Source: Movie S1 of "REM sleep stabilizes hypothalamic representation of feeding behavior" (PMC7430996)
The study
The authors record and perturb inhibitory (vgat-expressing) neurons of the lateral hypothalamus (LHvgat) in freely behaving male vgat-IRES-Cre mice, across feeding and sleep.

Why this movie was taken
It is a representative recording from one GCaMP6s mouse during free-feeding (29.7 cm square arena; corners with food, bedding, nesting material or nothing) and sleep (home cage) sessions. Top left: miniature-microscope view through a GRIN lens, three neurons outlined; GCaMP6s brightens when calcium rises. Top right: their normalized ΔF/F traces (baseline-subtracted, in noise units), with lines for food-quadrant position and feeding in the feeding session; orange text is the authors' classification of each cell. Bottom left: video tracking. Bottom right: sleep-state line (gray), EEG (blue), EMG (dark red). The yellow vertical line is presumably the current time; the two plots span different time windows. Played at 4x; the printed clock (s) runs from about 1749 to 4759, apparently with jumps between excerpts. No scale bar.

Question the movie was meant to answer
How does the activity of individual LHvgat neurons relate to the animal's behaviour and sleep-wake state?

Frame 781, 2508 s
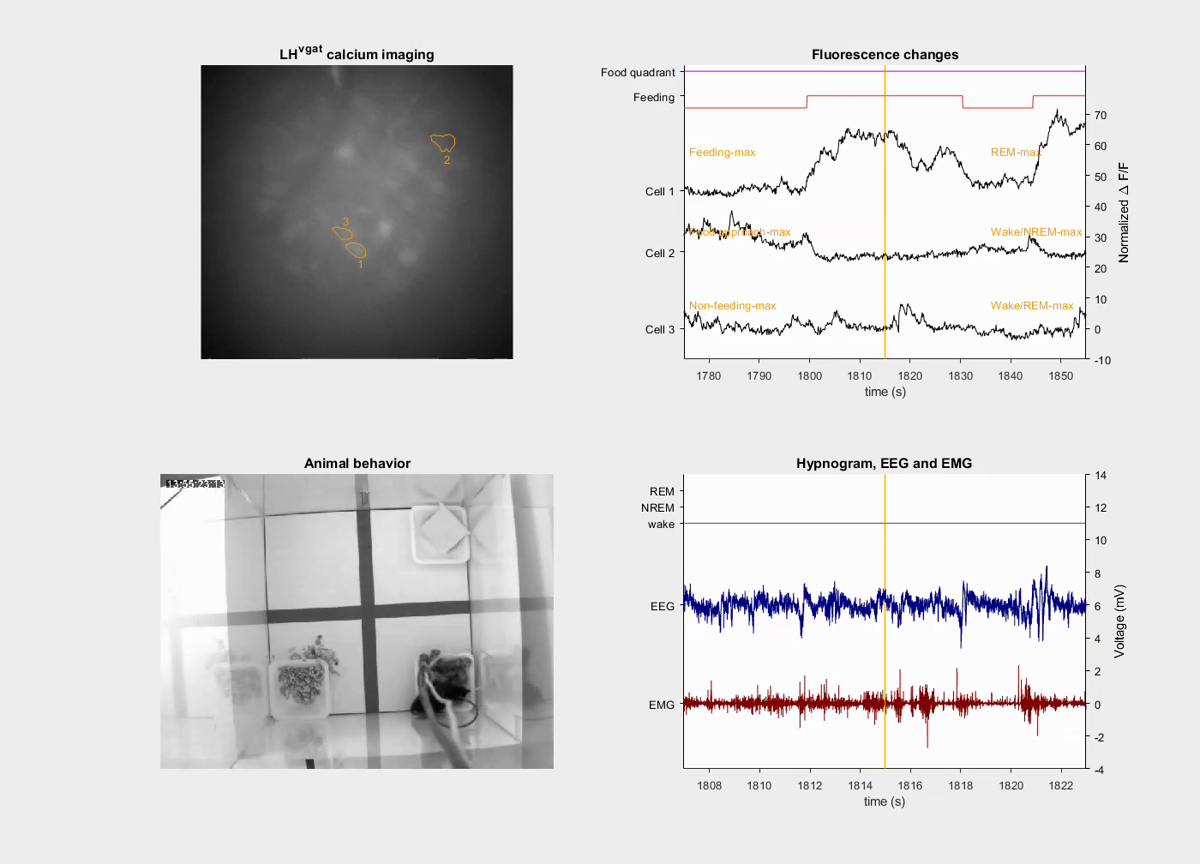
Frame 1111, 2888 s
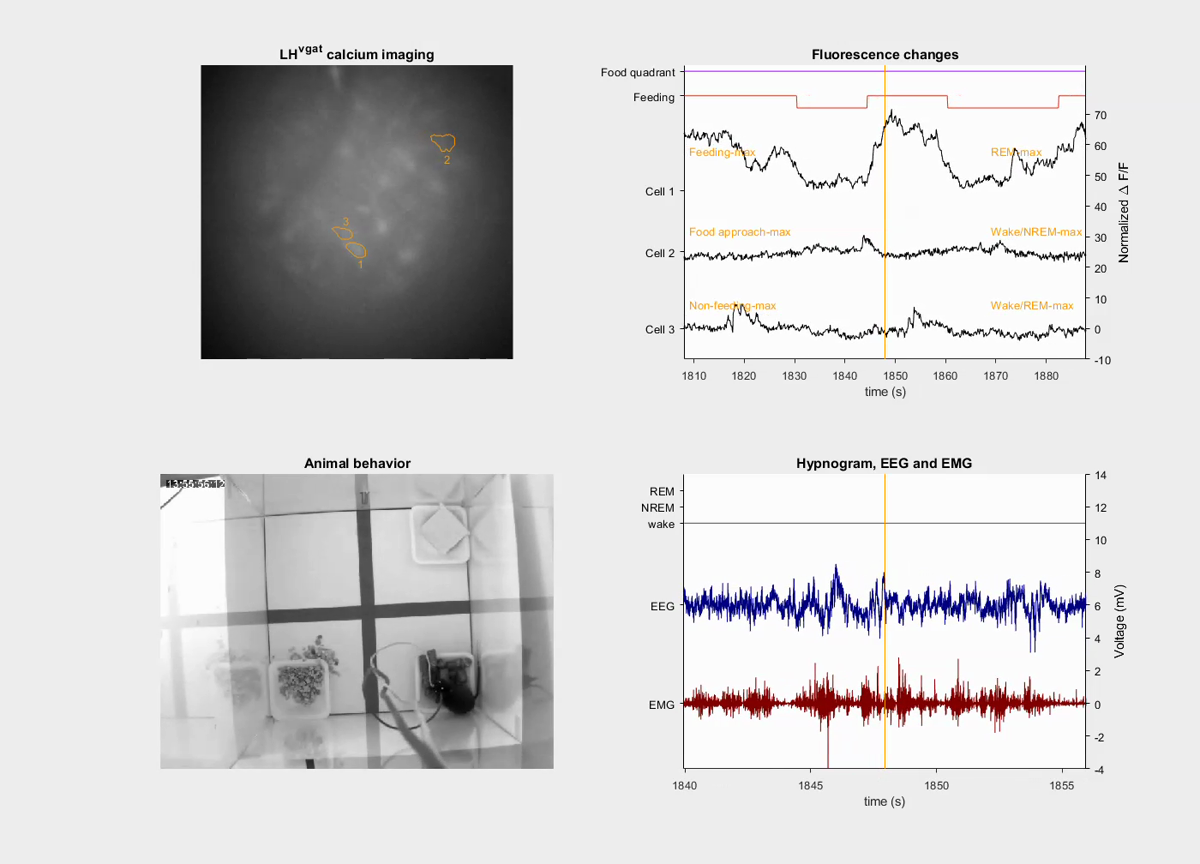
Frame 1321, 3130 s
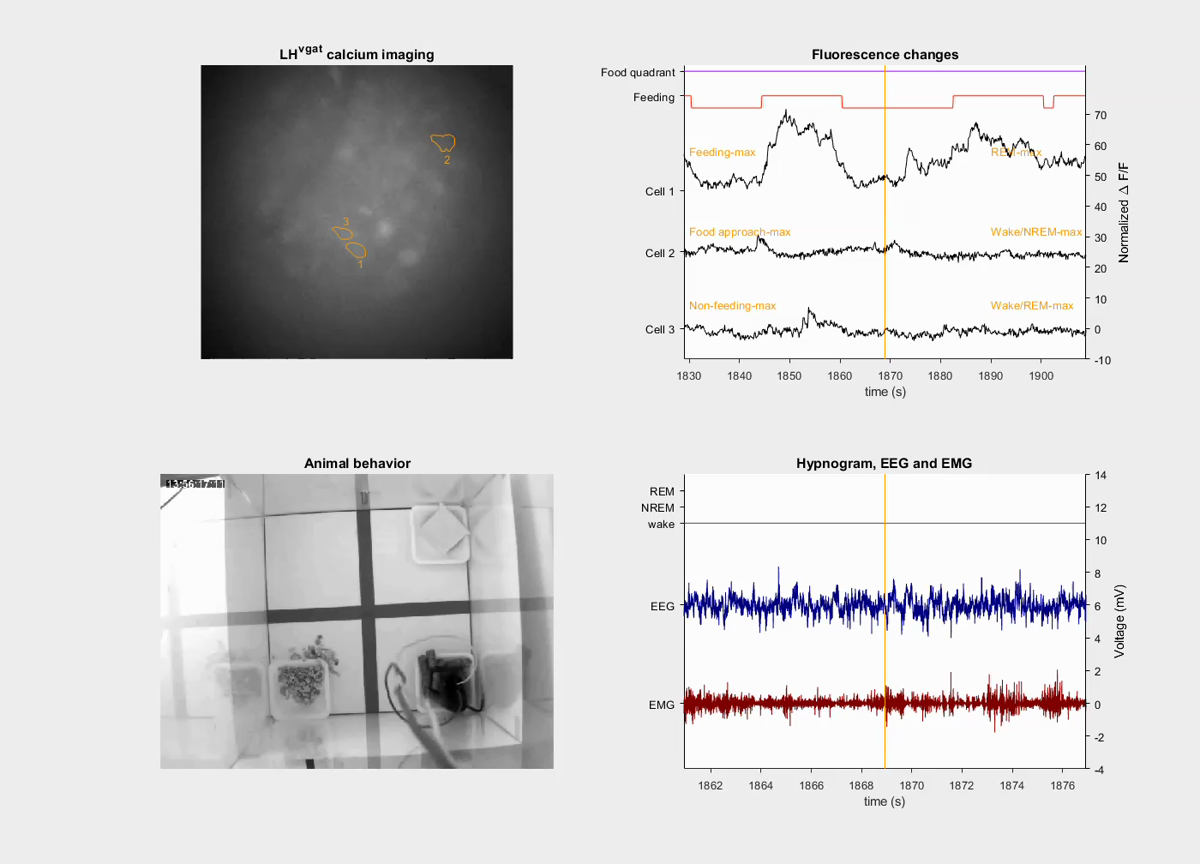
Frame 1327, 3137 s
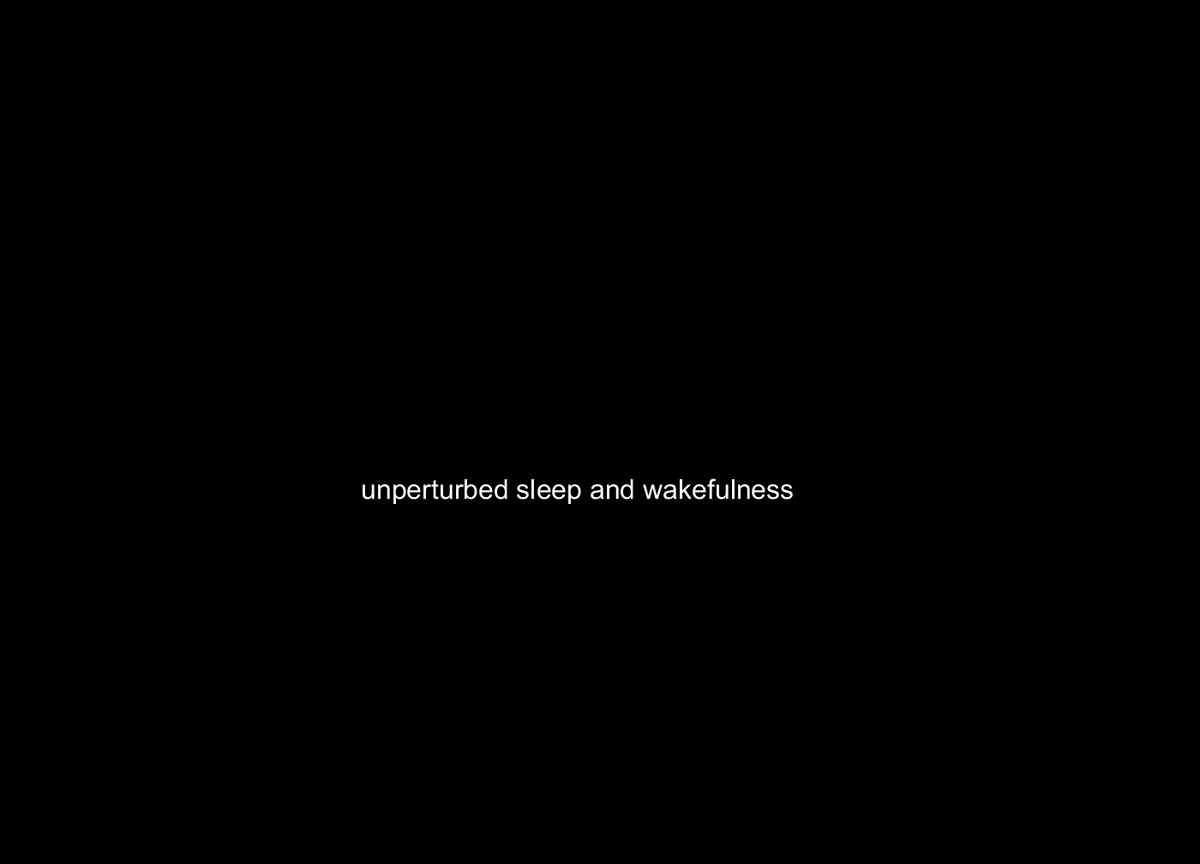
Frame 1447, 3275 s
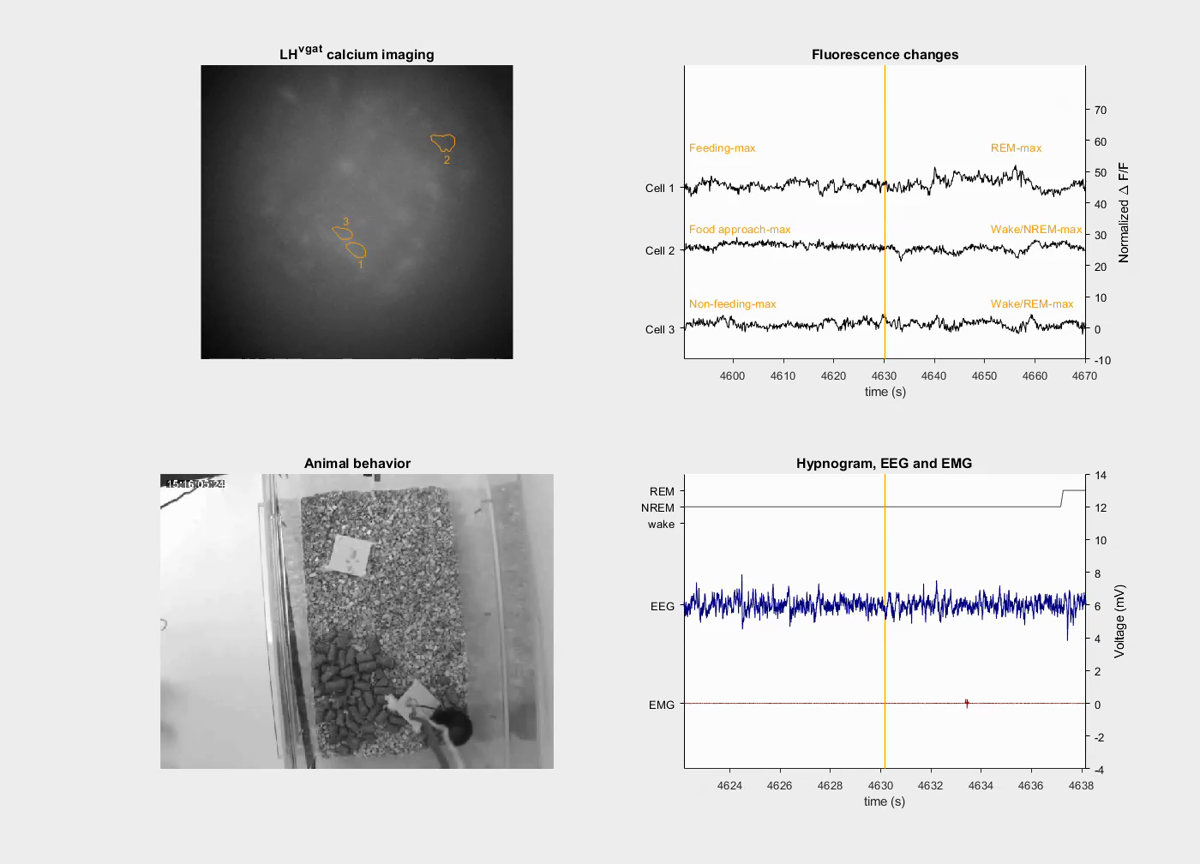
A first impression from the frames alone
An unoutlined neuron is strongly active in both eating and early REM. Seen: the neuron brightens at the onset of the first eating bout, more strongly late in it (about 1816-1824 s, plots' clock), and again late in the second (from about 1854 s). In sleep a spot at nearly the same position brightens around both REM onsets and fades while REM continues. Its sleep change looks as large as its eating change, whereas cell 1's REM change is about a tenth of its eating change. Inference: it may be the clearest dual feeding/REM cell here, and its REM activity seems phase-limited rather than lasting the whole state. Identity across sessions rests on position only.

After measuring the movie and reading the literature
Neuron flares during eating and near REM starts
One bright, unlabelled hypothalamic neuron brightened late in two of two eating bouts and near the start of two of two REM-sleep episodes, but that is too few events to show a real link, the paper already describes cells shared by feeding and REM, and in the sleep part of this movie the microscope picture appears about three seconds out of step with the plotted cell traces.

The count is small: one neuron, one mouse, two eating bouts, two REM episodes. It brightened late in 2 of 2 bouts and near the start of 2 of 2 REM episodes, fading before REM ended in both. The tests that would establish a link either failed or cannot be run. Eating against not eating gives p = 0.15, whole REM against the rest p = 0.43; early REM gives p = 0.008-0.019, but its window was chosen after looking. No other movie exists for replication.

What is seen is solid. With local background removed, the neuron rises modestly at the first eating onset, strongly near 1818 s, and again late in the second bout, about 8 s behind the outlined feeding cell. It also stays raised after the second bout, which weakens eating specificity. In sleep it is back near baseline by about 4700 s while REM continues to 4754 s. Glow surges, drift and clipping do not explain this. Vessel fork and bright landmarks align the sessions after an 8-13 px shift and the neuron moves with them, so I infer the same cell.

REM onset is not a tight trigger: one half-rise precedes scored REM by 2 s, the other rise follows by 7-10 s. Measured alike in pixels, the sleep-to-eating ratio is 1.4 here and about 0.8 for cell 1; the tenfold contrast came from a demixed plot. Still, it has the largest early-REM change of 46 blobs, with a second spot behaving similarly.

Sleep timing is compromised. In feeding, 3 of 3 traces match their pixels at zero lag. In sleep, field glow mirrors cell 2's plotted dips at r = -0.95 only with the picture 3.25 s late, in 3 of 3 chunks. Cells 1 and 3 do not confirm it, and which panel is displaced is unknown. Background over-subtraction would explain the inverse relation (inference). The slow decay survives a 3-s error; onset order does not.

The source paper already reports the main point: 12% of cells are feeding-max and REM-max, a footprint map that appears to include this cell, a feeding-active example cell whose REM activity declines, and a population trace peaking early in one REM episode. Its text says patterns stay stable in REM. Figs 2, 5, 6 and several SI figures were not opened as images. What remains is a hint, in one cell, of activity confined to early REM; cause and generality are untested.

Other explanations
1. Slow spontaneous flares that happen to fall in eating and REM (about 30%): for, 2 + 2 events, failed eating and whole-REM contrasts, loose timing, only about 7 s of NREM before the first episode and no long NREM control; against, quiet last ~60 s of REM 2 and the post hoc early-REM excess.

2. Two different cells at nearly one place (about 10%): for, the best shift varies across the field (8-13 px), so focus or scale changed; against, vessel and cell pattern shift together.

3. Glow, focus or drift artefact (under 5%): the biggest glow surges (4716, 4742 s) leave the local signal flat.

4. Display desynchronisation: alters onset by about 3 s but cannot create a decay over tens of seconds. The offset is about 90% likely real; it rests on one cell's trace, and which panel is displaced is not settled.

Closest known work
Nearest, opened: PMC7430996 (source). Same: LHvgat cells active in both feeding and REM, example traces declining within REM. Left as new: only a hint, from one cell and 2 episodes, that a feeding-active cell may be limited to early REM.

PMC13519010 (passages opened): single-cell LH-Vgat imaging, 30% REM-active, preferences drift over sessions; no feeding; its supplementary transition plots not seen.

PMC7946974 (passages opened): LH GABA photometry highest in REM; bulk signal, no feeding pairing.

PMC8551479 (search abstract only): preoptic NOS1 neurons more active in LATER parts of REM bouts; same kind of phase preference, other cells, opposite phase.

PMC2909908 (search abstract only): many tuberal-hypothalamic GABA neurons activated in REM by Fos.

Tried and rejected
Whole-REM contrast for the neuron: nothing (p = 0.43). Eating contrast: not significant (p = 0.15). Matching plotted sleep traces to pixels over speeds 0.5-1.5x and lags +/-38 s: cells 1 and 3 gave no convincing match (r at most 0.63), cell 2 reached 0.75 at an unrelated place at -3.5 s. Moving the cell outlines 9-13 px with the tissue did not rescue it. Image jitter and mouse movement against EMG to decide which sleep panel is displaced: undecided. A tight REM-onset lock: rejected. The "tenth" contrast with cell 1: rejected for like-for-like pixels.

